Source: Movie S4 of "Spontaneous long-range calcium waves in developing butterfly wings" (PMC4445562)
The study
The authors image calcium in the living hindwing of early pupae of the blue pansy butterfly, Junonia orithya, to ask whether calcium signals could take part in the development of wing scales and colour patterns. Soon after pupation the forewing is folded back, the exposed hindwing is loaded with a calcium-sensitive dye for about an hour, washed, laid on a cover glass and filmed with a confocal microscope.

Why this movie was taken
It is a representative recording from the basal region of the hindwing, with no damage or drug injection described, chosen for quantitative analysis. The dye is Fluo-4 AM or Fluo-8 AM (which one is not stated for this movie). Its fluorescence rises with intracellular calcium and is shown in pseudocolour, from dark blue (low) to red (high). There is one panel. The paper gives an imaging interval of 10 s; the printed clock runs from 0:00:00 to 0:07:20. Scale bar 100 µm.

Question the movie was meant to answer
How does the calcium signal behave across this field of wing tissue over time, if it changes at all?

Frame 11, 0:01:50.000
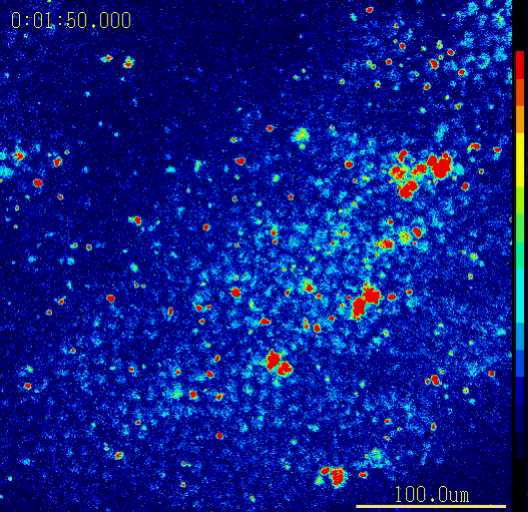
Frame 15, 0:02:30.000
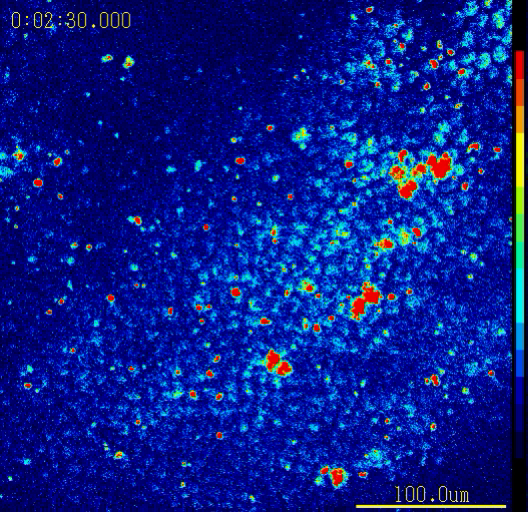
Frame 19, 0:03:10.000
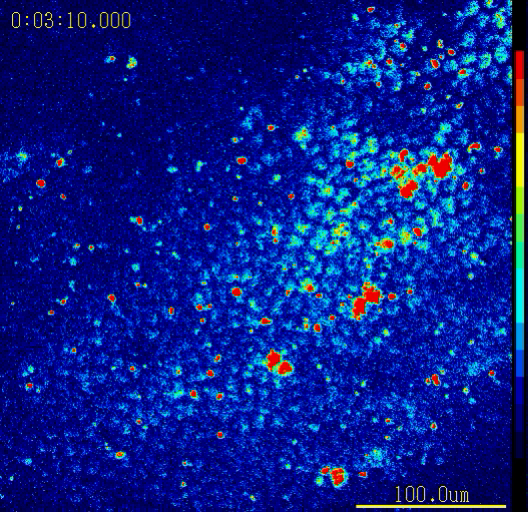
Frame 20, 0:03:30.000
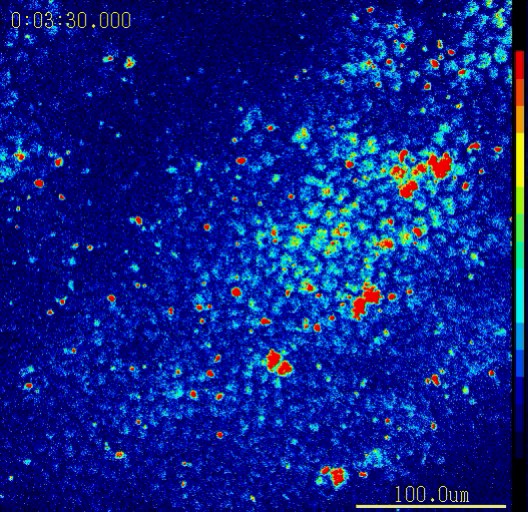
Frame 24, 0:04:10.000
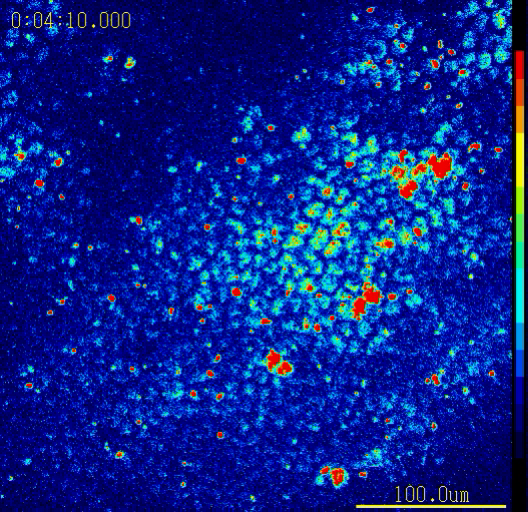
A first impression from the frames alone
One slow, broad calcium wave crosses undrugged wing epithelium after about 90 s of rest. Seen: the sheet is stable from 0:00 to 1:30. Cell-sized patches then brighten in the corner by 1:50, beside the largest cluster by about 2:30, through the middle by 3:10-4:10, and weakly in the last recruits by 5:20-5:40. The measured pace is about 1.5-1.6 um/s without clear slowing, and most sharp bright spots keep their places and levels. Inference: steady advance over some 300 um suits a relay in which each cell renews the signal better than diffusion from one source. The saturated clusters are inside the path and do not appear to start it. Known: both slow and fast intercellular waves occur in Drosophila wing discs, so speed alone does not name the mechanism. One wave cannot show whether this is normal development or a response to folding back the forewing, loading and mounting.

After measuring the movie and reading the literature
Slow calcium wave crosses a butterfly wing
In a living butterfly pupal wing, a wave of raised calcium sweeps from one corner to the opposite side of the filmed field in about four minutes; it is real, but the source paper already reports and plots it from this same movie.

What this movie cannot test comes first: it shows one wave in one wing, with no drug, no second dye and no view of the origin.

The wave itself is real. The tissue rests for about a minute and a half; 0.04% of pixels pass threshold in frames 1-9, against 19.9% over the movie. Calcium then rises from the top-right corner towards the lower left. Of 292 cell-sized spots with a usable onset, 256 lie within 40 s of one straight moving front and 36 do not. Order with distance holds in 33 independent-sized blocks (0.93, shuffled maximum 0.59). Drift is at most half a pixel. Speed is about 1.6-2.0 µm/s by different fits, without steady slowing.

The first reader inferred renewal from cell to cell, not diffusion from one source. Diffusion from the visible corner fits clearly worse. A distant source fits almost as well as a straight front, however, so distance and time alone do not settle it; that fit needs a source about 2.3 mm away and a diffusion coefficient near 2,200 µm²/s, which I judge implausible. Level amplitude through mid-path also favours renewal, though late cells are weaker. Renewal is therefore likely, but inferred. Saturated clusters do not start the wave; whether they stay constant cannot be read from clipped colour.

In other movies an ordered onset was measured in one of five opened, S3, while an earlier S3 window was unclear. All five show moving or successive patches by eye.

The source paper already contains the finding. It describes this crossing in the text, draws its front each minute and plots five ROIs, and discusses slow-wave class, unseen origins and mechanism, including no effect of octanol. Repeated oscillations, damage waves and loss after thapsigargin are in Figures 1, 4 and 5. The nearest independent case is the Drosophila disc, where slow waves follow mechanical stress. The paper answers mounting pressure with waves in wings off the glass, data not shown, but folding, loading and laser exposure remain open.

One unremarked detail, a quicker fall than rise, holds in 204 spots but weakens when unfinished falls are counted, and the published traces already show it. The verdict is a true, already published observation of low new interest.

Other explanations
1. Diffusion from one source (about 0.1). For: late cells are weaker; a distant source fits nearly as well. Against: corner source fits poorly; distant source needs implausibly quick diffusion.
2. Phase wave of independently timed oscillating cells (about 0.08). For: Figures 1g, 1j and 1l show repeated oscillations. Against: flat rest before one ordered sweep, and only one wave in the 10-min trace of Figure 2b. Not excluded.
3. Focus, movement or dye artefact (about 0.02). Against: drift at most 0.5 px; never-active tissue changes about 1 level; ordered rise then fall. No second dye exists to test it. Figure 5e plots three ROIs from one thapsigargin-treated animal whose oscillations stop; text n = 4.
4. Separate question: triggered by handling. For: fly discs make slow waves after mechanical stress, and needle damage yields waves in 3 of 9 butterflies. Against: waves in wings not on glass, data not shown, and normal development of operated pupae. Folding, loading and laser exposure remain untested: cannot tell.
5. A second left-edge front. For: 31 cells poorly ordered from the corner, some at about 220 s. Against: residual of 1 s from one straight front, matching the paper's diagonal fronts.

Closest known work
PMC4445562 (source, opened): the same wave, movie, direction and timing. Left over here: 292 onsets in place of five ROIs, and a linear-against-diffusive fit; no new biology.
PMC4980486 (opened by passage): Drosophila disc waves after mechanical stress, about 0.76 µm/s in vivo, needing InsP3R, SERCA and Inx2. Similar slow pace; different animal and stage, and a known trigger.
PMC5317010 (opened by passage): fly disc waves at 15-18 µm/s, gap-junction dependent; about ten times faster.
PMC11856899 (opened by passage): same butterfly, damage-induced 5-7 min oscillations with locally spreading waves; cites the 2015 speeds.

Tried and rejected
Clusters as pacemakers: no local lead. Steady slowing: unweighted exponent 0.73 against robust 0.94, and local speeds do not fall steadily. The unweighted sqrt-linear gap was small (723,407 against 688,010). My first claim that linear advance excludes diffusion: narrowed, since a distant source fits nearly as well. Shortening along the whole path: fails beyond 260 µm. Left-edge second wave: not needed. S3 fall slopes of 0 reflect 16.65-s whole-frame timing and were not used.

